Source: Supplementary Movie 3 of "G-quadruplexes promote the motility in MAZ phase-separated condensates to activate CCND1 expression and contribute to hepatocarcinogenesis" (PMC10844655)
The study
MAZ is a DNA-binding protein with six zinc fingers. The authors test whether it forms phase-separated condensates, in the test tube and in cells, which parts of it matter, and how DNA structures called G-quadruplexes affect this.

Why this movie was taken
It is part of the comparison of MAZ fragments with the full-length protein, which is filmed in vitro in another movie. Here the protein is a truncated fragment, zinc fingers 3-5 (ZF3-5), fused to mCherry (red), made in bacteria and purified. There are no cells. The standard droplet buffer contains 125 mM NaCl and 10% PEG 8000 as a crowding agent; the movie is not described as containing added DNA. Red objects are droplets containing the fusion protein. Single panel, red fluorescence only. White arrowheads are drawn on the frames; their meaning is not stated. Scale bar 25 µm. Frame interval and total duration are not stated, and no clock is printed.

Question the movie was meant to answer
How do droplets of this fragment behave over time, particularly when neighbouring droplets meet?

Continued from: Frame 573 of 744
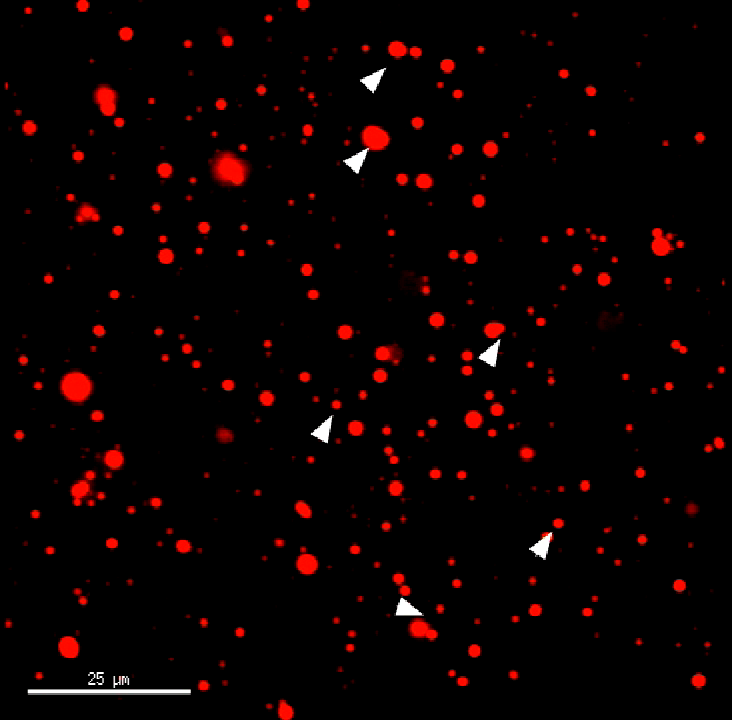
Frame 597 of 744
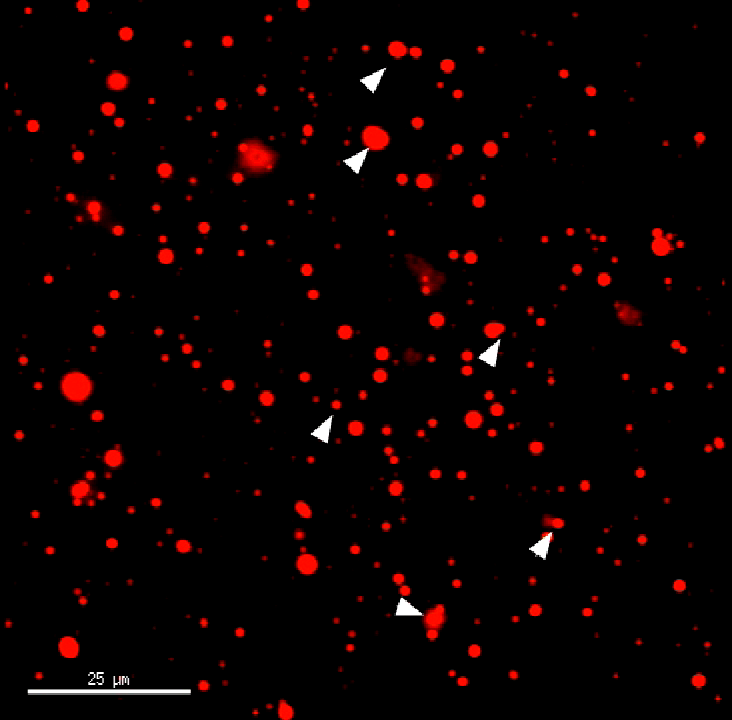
Flow separates both contact candidates from the last note, so neither pair of ZF3-5 droplets had fused. In the upper left, the mobile droplet pulls about 3 µm away from its neighbour, and both end round, in focus and divided by a clear gap. Beside the lowest arrowhead, the doublet I favoured also comes apart: the larger droplet slides about 3 µm, leaves the small resident intact and now overlaps the next one. I was wrong to rank that as the better contact. Two liquid droplets joined by a neck should not part so cleanly, so the pairs were probably stacked at different depths or kept apart by a film of buffer.

The large hazy droplet travels another 4-5 µm in the same general direction, uncovering one resident and reaching another. Near the lower-right arrowhead, a newcomer briefly sharpens as a separate body beside its resident, then blurs over its edge. The upper ellipsoid stays joined but oval, and remains the strongest evidence for coalescence.

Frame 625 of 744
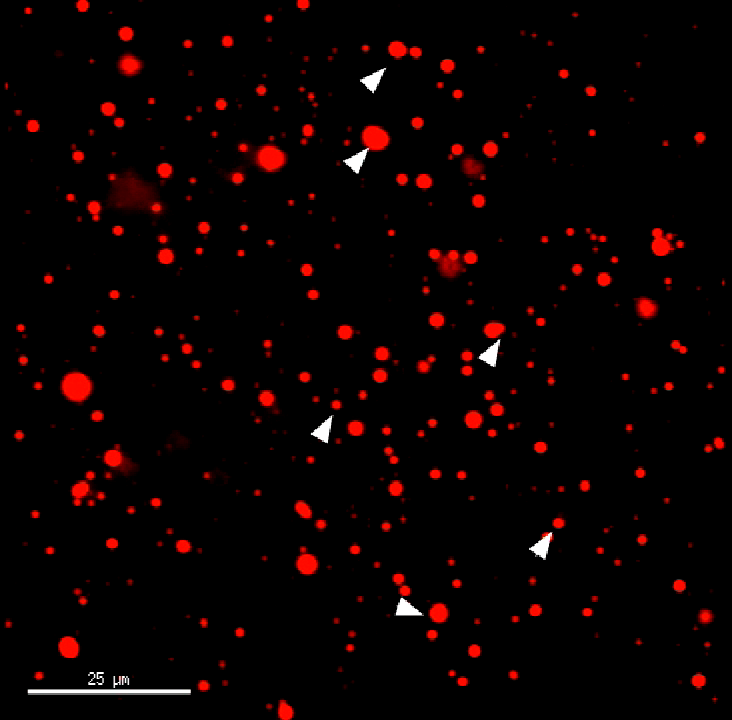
Flow and settling give the ZF3-5 droplets a new fusion candidate beside the lowest arrowhead. The droplet that pulled away from one resident sharpens over the next, and the lobed pair becomes a single round body about 3 µm across. It then holds still for the rest of the interval, near the resident's former position. Rapid rounding fits liquid coalescence, but the larger droplet may simply have settled over its neighbour, so only continued association would strengthen the case.

In the upper left, the large hazy droplet moves about 2 µm, sharpens and nearly stops, probably at the surface. The resident at its edge stays separate, while fainter specks beneath it are masked.

Elsewhere, overlap again ends in passage. A small droplet skirts the older elongated body and refocuses beyond it, leaving its shape unchanged. The newcomer near the lower-right arrowhead crosses its resident and disappears without visibly enlarging it, so it more likely left focus than fused. The upper ellipsoid remains oval.

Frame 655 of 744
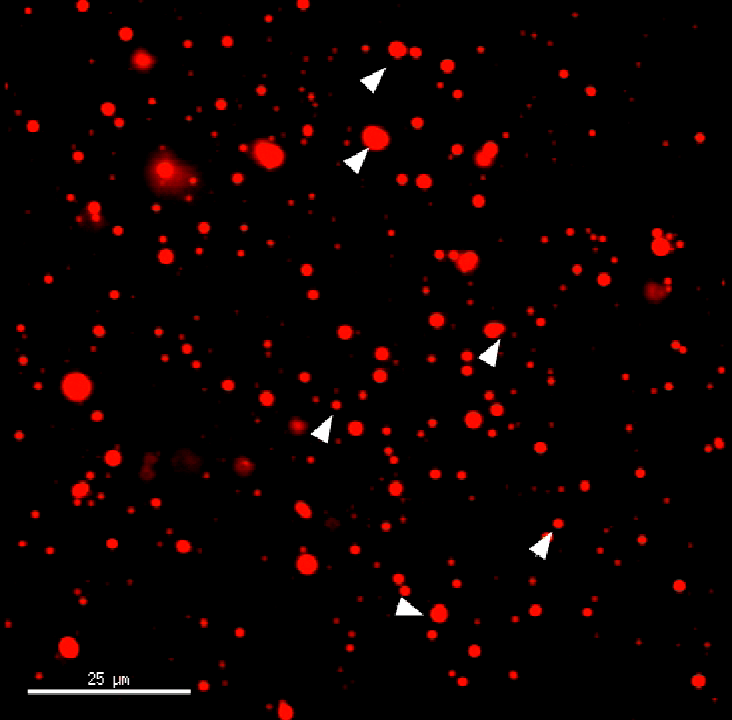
Flow delivers suspended ZF3-5 droplets to three anchored neighbours, producing fusion candidates at different stages. In the upper left, the large droplet that stopped earlier stays in place while a blurred visitor sharpens against its side, and the pair becomes one smooth oval about 5 µm long. The absence of a notch fits protein flowing through a neck, but overlap can still explain it.

Below the upper ellipsoid, a hazy droplet crosses two residents and a newcomer that has just settled in line with them, making a row of three. It then sharpens and meets the right-hand one. Their notched outline fills into a lumpier, larger body, while the middle resident stays separate. Nearby, another visitor forms an elongated doublet about 4.5 µm long whose lobes remain distinct, so only contact is plausible.

The round body beside the lowest arrowhead has not moved or released its neighbour, which modestly strengthens the case for fusion there. Passing continues elsewhere: a very diffuse body travels about 6 µm and now surrounds a resident that still stands out. The upper ellipsoid stays oval.

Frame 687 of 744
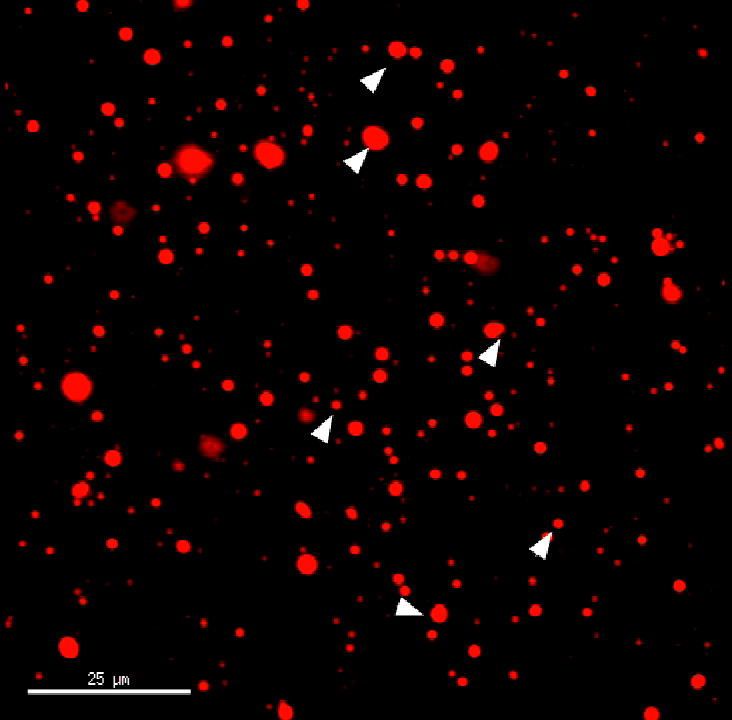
Surface tension now appears to complete a fusion in the ZF3-5 doublet to the right of the upper ellipsoid. Two lobes that were both in focus lose their notch within about two frames, become an oval about 3.7 by 2.8 µm, and then round steadily to about 3.2 by 2.8 µm while staying put. I was too cautious in calling this only contact. The final size is roughly what pooling both lobes would give, and neither lobe slides out, so this is stronger evidence for liquid coalescence than masking.

The row of three weakens, however: its visitor blurs and moves past the right-hand resident, which re-emerges small and round, so the "filled" notch was overlap. The large diffuse body likewise travels about 4 µm, sharpens and uncovers an intact resident.

The upper-left oval stays joined and shortens slightly, which favours a shared liquid body over two stacked droplets, though its hazy rim leaves masking possible. Near the right edge, a droplet sharpens against a small resident, but their lobes remain distinct. Other droplets settle alone, and the upper ellipsoid stays oval, so rounding speed still differs between droplets.

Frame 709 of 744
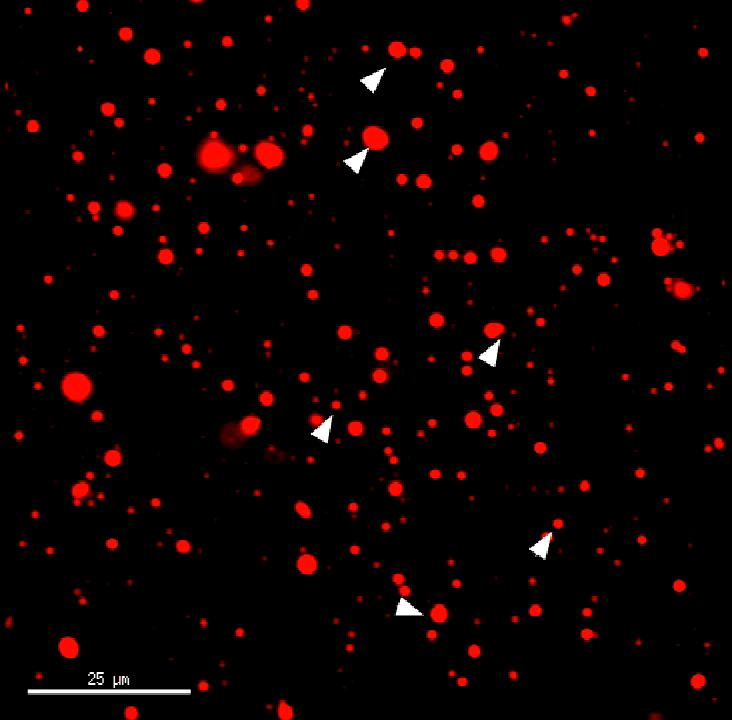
Flow separates more ZF3-5 droplets than it joins. Near the right edge, the droplet that sharpened against a small resident slides about 2 µm away, turns soft-edged and leaves the resident round, so that contact was never a neck. The visitor that crossed the row of three settles about 2 µm farther on as a separate sphere, confirming a pass. In the upper left, the large hazy body moves about 3.5 µm toward the anchored oval without touching it, clearing its former neighbour. A smaller blurred droplet then overlaps a resident just below, which stays distinct.

Sharpness again does not guarantee anchoring: an in-focus droplet left of centre shifts about 2 µm with a fading neighbour behind it. Sedimentation meanwhile delivers new droplets that sharpen without fusing, one low on the right beside a resident, one between residents in the upper left.

The upper-left oval, the newly rounded body beside the upper ellipsoid and the droplet by the lowest arrowhead all stay whole, which modestly favours fusion over masking there. The ellipsoid remains oval.

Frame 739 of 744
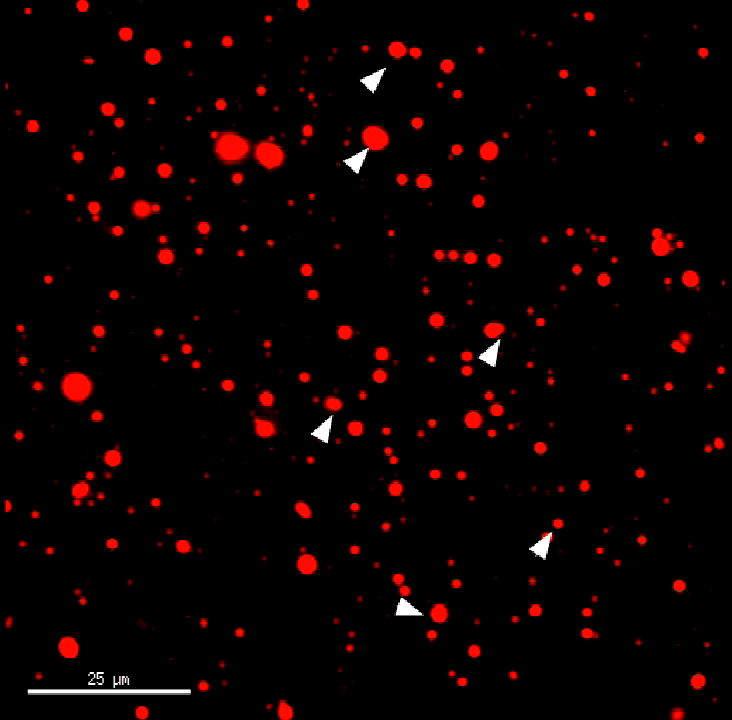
Flow and surface tension give the ZF3-5 droplets one last fusion candidate, at the arrowhead left of centre. A mobile droplet drifts about 3 µm to a smaller resident, the two form a lobed doublet while fairly sharp, and the lobes then blend into one oval body. Touching, necking and then smoothing is the order expected of liquid coalescence. However, the merged body is only a few frames old, and the larger droplet could still be sliding over its neighbour.

Other encounters remain passes or near-misses. The droplet near the right edge refocuses about 2 µm away as a sphere, leaving its former resident round. In the upper left, the large hazy droplet moves about 3 µm, masks a small resident and nearly reaches the anchored oval, while another droplet meets a resident with both lobes distinct. The visitor that crossed the row of three shifts again by about 1 µm, so it had not settled firmly.

The upper ellipsoid stays oval and the earlier merged bodies stay whole: ZF3-5 droplets probably can fuse, but relax unevenly.

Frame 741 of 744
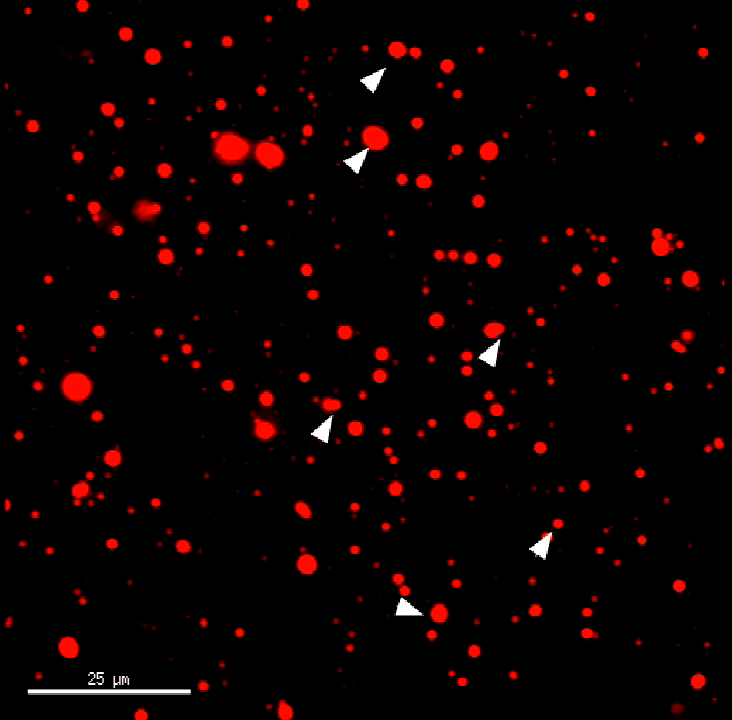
The last fusion candidate weakens almost at once, because focus separates the two ZF3-5 droplets at the arrowhead left of centre. Over two frames the smooth oval becomes lobed again, with a sharper lobe on one side and a softer, dimmer one on the other. A liquid droplet that had merged should not regain its lobes, so the mobile droplet was probably still sliding over its resident at a different depth. I was wrong to read that smoothing as necking.

The upper-left pair behaves the same way: its larger member suddenly blurs and spreads over the small resident, which still stands out within the haze. This abrupt loss of focus fits vertical jostling better than a change in the protein. Another droplet at the lower right edge fades out of focus.

The large hazy droplet remains close to the anchored oval without clear joining. The upper ellipsoid and other bodies that earlier appeared merged stay whole, so the evidence for coalescence now rests on those.

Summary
The MAZ ZF3-5 fragment, with no cells or described DNA, is already condensed into protein-rich droplets at frame 1. Protein-protein contacts, helped by PEG crowding, probably hold them together. Through frame 741, droplets sink from the buffer and collect on a surface, probably the coverslip, so the in-focus droplet area nearly doubles, while slow flow carries suspended ones past (clear by frame 203). Many encounters end without fusion: droplets overlap at different depths, then separate intact (frames 225, 597 and 709). Others join and stay joined. Two in-focus droplets form a doublet by 283, shorten from 5.1 to 4.4 µm by 377, take up a third by 471 and stay one oval body to 741. A neighbouring doublet loses its notch just after 655 and is nearly round by 687. Lasting joins also appear in the upper part of the left half (by 177), lower left and left of centre (by about 380), at the topmost arrowhead (by 443), in the left-hand group (by 529), at the lowest arrowhead (by 625) and in the upper left (by 655). Joined shapes relax unevenly: the lopsided doublet present by 95 loses its notch but stays oval. Frame interval is unknown, so these are frame numbers, not rates.

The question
When neighbours truly touch, ZF3-5 droplets can fuse and relax like a viscous liquid. The best evidence is the upper ellipsoid (283, 377, 471, stable to 741) and the doublet that rounded between 655 and 687. The lower-left droplet adds support: it grew from about 3.0 to 3.4 µm after meeting a 2.2 µm visitor, roughly conserving volume. Joins with tiny residents, as at the lowest arrowhead, are weaker, because droplet interiors are saturated and a larger droplet could mask a smaller one. Several candidates came apart (573, 597, 741). With one focal plane and no clock, the movie cannot give a fusion frequency, viscosity or difference from full-length MAZ. Slow relaxation is not peculiar to the fragment: in the paper's full-length movie, one joined pair also stays elongated, about 3.2 by 1.85 µm, until the end.

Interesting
First, joined droplets relax unevenly. The doublet beside the upper ellipsoid goes from a length-to-width ratio of about 1.7 to 1.1 within some 50 frames. The elongated body made at the start falls only from 2.1 to about 1.6, and the lopsided doublet stalls near 1.4. Gelation, ageing or surface pinning could explain this; in other condensates, viscoelasticity makes fusion time depart from the simple viscosity-to-tension prediction (PMC8514506). I am confident of the difference, not the cause. FRAP (photobleaching recovery) at different droplet ages, passivated glass and optical-tweezer fusion would separate these.

Second, small anchored droplets do not hold their signal. Between about frames 160 and 500 the faintest specks vanish and small droplets lose roughly half, while saturated ones keep most of their visible area. Ostwald ripening, transfer of protein from small to large droplets, would do this, but so could bleaching, focus drift or display clipping. Loss was no greater near large droplets, so confidence in ripening is low. Unsaturated, timed size tracking and measurement of dilute-phase concentration would test it.

Third, droplets pass closely without joining (225, 597, 709). Charge repulsion or a slowly draining buffer film could delay fusion, but depth separation may suffice, so confidence is low. Surface charge is thought to stabilise condensates against coalescence (PMC11053090). Fast 3D imaging, varied salt and zeta-potential measurements would help; an mCherry-only control should accompany all three.

